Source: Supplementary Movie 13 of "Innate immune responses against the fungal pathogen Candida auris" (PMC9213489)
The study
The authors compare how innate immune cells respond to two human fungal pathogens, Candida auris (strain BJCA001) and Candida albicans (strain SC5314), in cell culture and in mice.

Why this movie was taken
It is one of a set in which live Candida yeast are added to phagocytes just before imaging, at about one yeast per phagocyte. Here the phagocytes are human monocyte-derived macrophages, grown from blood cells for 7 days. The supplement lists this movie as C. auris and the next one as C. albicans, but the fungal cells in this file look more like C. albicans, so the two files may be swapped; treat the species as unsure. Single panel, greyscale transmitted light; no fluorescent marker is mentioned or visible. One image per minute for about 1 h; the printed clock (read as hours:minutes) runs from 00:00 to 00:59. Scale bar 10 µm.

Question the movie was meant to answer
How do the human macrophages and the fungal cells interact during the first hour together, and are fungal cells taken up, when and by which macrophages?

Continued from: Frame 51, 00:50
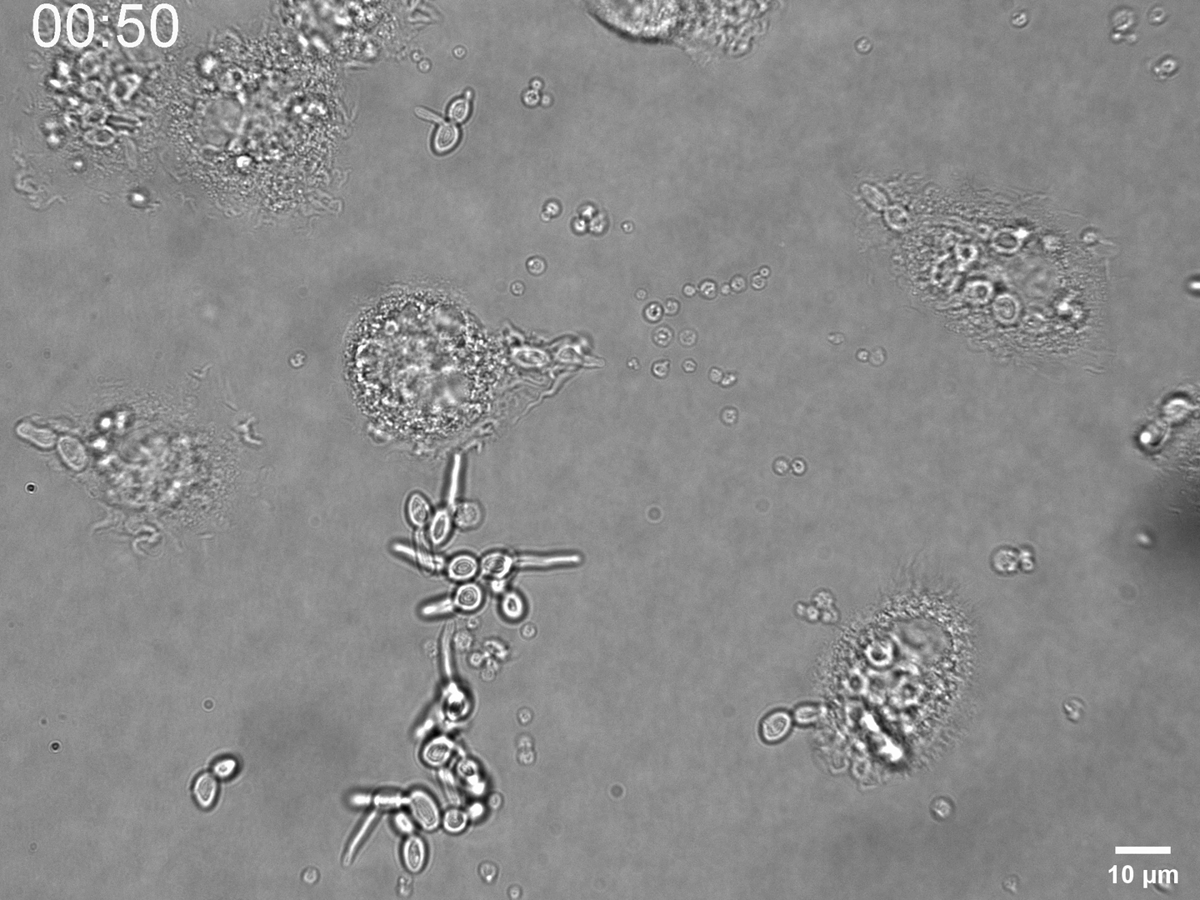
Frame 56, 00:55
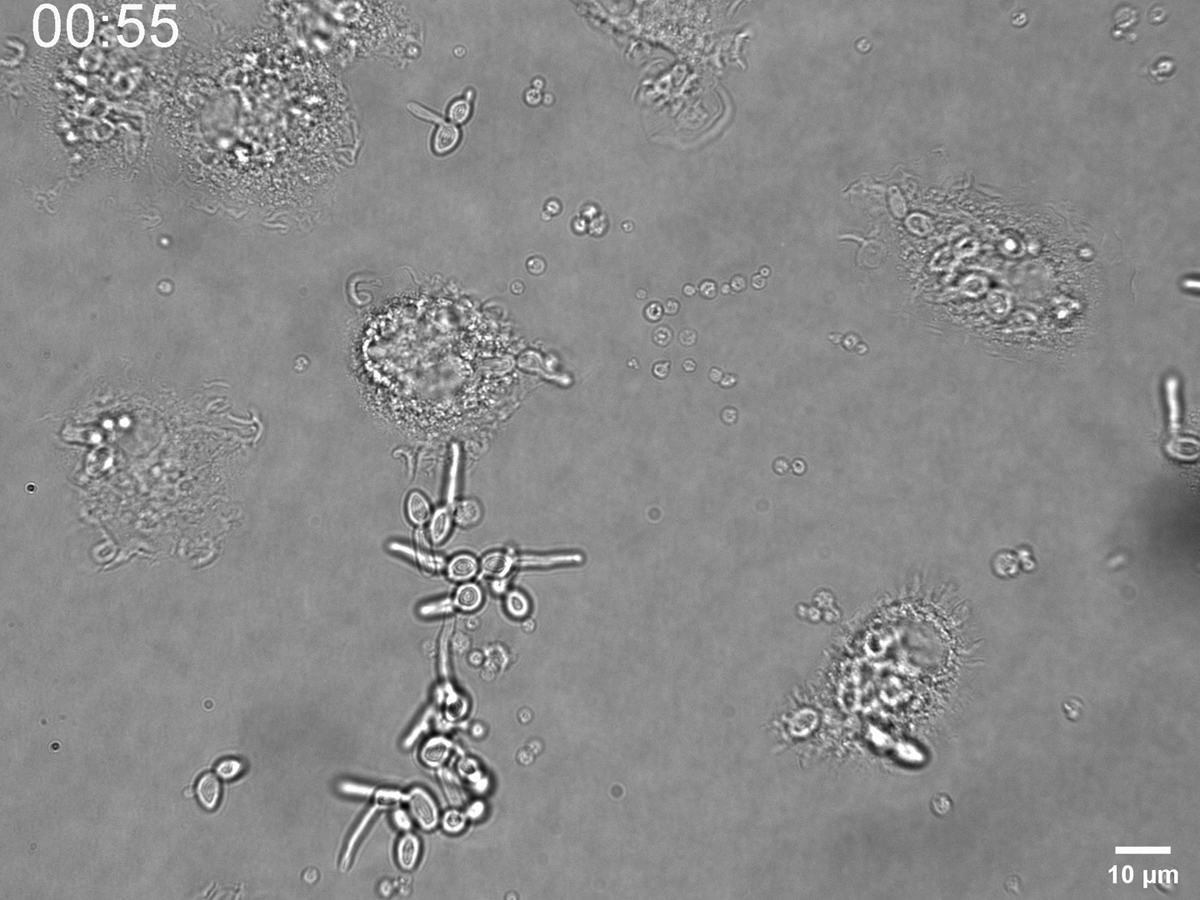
Several macrophages now finish what they had begun, moving from wrapping to pulling yeast in. The left macrophage is fastest: between 00:51 and 00:52 its protruding pair jerks inward, the elongated bud by nearly 6 µm, and the mother yeast then sits among the cell's granules. The bud's outline softens while the mother's stays distinct, so sealing is unproven; ruffles then spread around the body. The central macrophage withdraws its long sheet while drawing its pair about 6–7 µm inward. One yeast enters the granular edge and the tube still projects, so the traction missing at 00:50 has arrived, probably through actomyosin.

The lower macrophage turns its bud contact into engulfment, with processes surrounding the mother yeast by 00:53 and hauling it about 5 µm closer. Its old raised pair stays bright and protruding, so capture order does not set uptake order. The upper-right macrophage pulls its pair in another 4 µm.

The top macrophage extends a large looping ruffle without visible prey. Germination is uneven: several free tubes gain 1–2 µm, but the central cluster's longest nearly stalls after 00:50 while its mother puts out a new projection, and the slowest isolated pair starts a side projection by 00:54.

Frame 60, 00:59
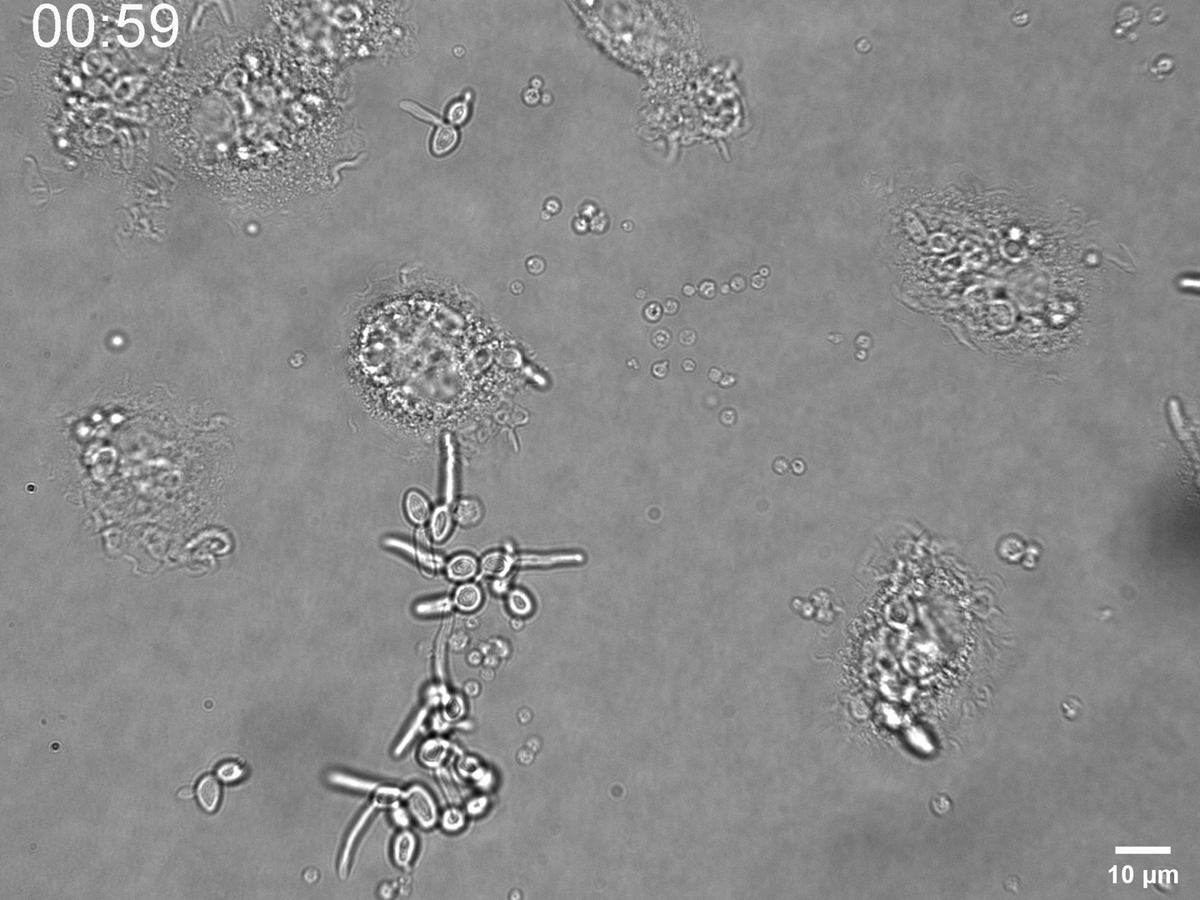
The macrophages end the hour consolidating captures, with pulling and wrapping still running in parallel. The lower macrophage draws the mother yeast from its extended margin into the cell edge by 00:57, where its outline blurs, fitting uptake. From 00:56 ruffles burst out at the nuclear end, so actin growth there probably resumes as the prey-side extension contracts. Its old raised pair still projects, bright and unsealed.

The upper-right macrophage carries its latest pair about 5 µm inward, and the central one pulls its pair about 3 µm, though the tube still protrudes. The cluster tube that met the central cell's lower margin earlier now runs further into it, its outline roughened as if by membrane. At the field edge, the macrophage already working there sends processes past another germinated yeast at 00:56, and the mother moves out of view by 00:59 while its tube tilts, suggesting capture.

The top macrophage's loop collapses by 00:56 without prey. Most free tubes still grow, the clearest by 1–2 µm, although the central cluster's longest has nearly stopped at about 12 µm. Many fungi therefore remain uncaptured and growing, further favouring C. albicans. No killing is visible.

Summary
Human macrophages captured live yeast by extending ruffles and processes, wrapping their prey, then pulling it in; the actin and myosin roles are inferred from other work. At 00:00 nearly all yeast lay free. The corner macrophage probably took the first by 00:05, and the upper-left one another at 00:07. The lower macrophage wrapped a V-shaped pair by 00:12, held it inside by 00:15, then reeled in a chain one member at a time. The upper-right macrophage cleared most of its cluster by 00:19. The central macrophage touched its pair at 00:05 but surrounded it only by 00:50 and was still pulling it in at 00:59. Meanwhile free yeast formed narrow tubes, visible by 00:17–00:19, growing about 0.3–0.4 µm per minute and often more than 10 µm long by 00:59. Germination was uneven: one isolated pair began a projection only at about 00:54, and one long tube nearly stalled after 00:50. Germinated yeast were also engulfed (00:32–00:44). Tube growth favours C. albicans over the listed C. auris. In the companion movie listed as C. albicans, the yeast only budded through 00:59, which fits a swap, but shape alone cannot settle the species. No killing of either cell type was visible.

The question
Yes, fungal cells are taken up, within minutes and throughout the hour, but unevenly. The corner (00:03–00:05, 00:15–00:19, 00:29–00:35), lower (00:10–00:15, 00:23–00:32, 00:53–00:57) and upper-right (00:07–00:19, 00:35–00:59) macrophages took several; the upper-left took one at 00:07, and the left one drew in a pair at 00:51–00:52. The central cell's capture was late and incomplete, and the top cell captured none in view. Most of the central fungal clusters remained free. The movie answers this partly: contact, wrapping and inward movement are clear, but transmitted light cannot prove that phagosomes sealed. It also cannot show which receptors acted, whether engulfed yeast died, or, alone, how the two species compare.

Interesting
First, yeast captured early by the lower macrophage still look rounded at 00:59, while free ones carry long tubes. The phagosome may restrain germination, for example by limiting nutrients or acidifying. Low confidence: overlap could hide tubes, the corner macrophage's cargo includes a tube about 7 µm long from an already germinating yeast, and in other work C. albicans began forming hyphae in acidic phagosomes (PMC6134096). Test: image wall-labelled yeast in 3D, with and without phagosome acidification.

Second, the central macrophage probed one pair for about 40 minutes before wrapping it, after a tube had formed. Germination may have exposed better ligands, or this cell may simply have been slow; in mouse J774 macrophages, hyphae under 20 µm showed no link between length and engulfment rate (PMC3305454). Low confidence from one encounter. Test: compare wild-type with tube-defective yeast, staining exposed glucan and blocking Dectin-1.

Third, a cluster of small round bodies beside the lower macrophage, touching its spread margin around 00:35–00:40, remains outside at 00:59 while yeast are taken. This suggests selective uptake; moderate confidence, though weak contact is an alternative. Test: identify the bodies with platelet markers and offer uncoated or mannan- or glucan-coated beads.

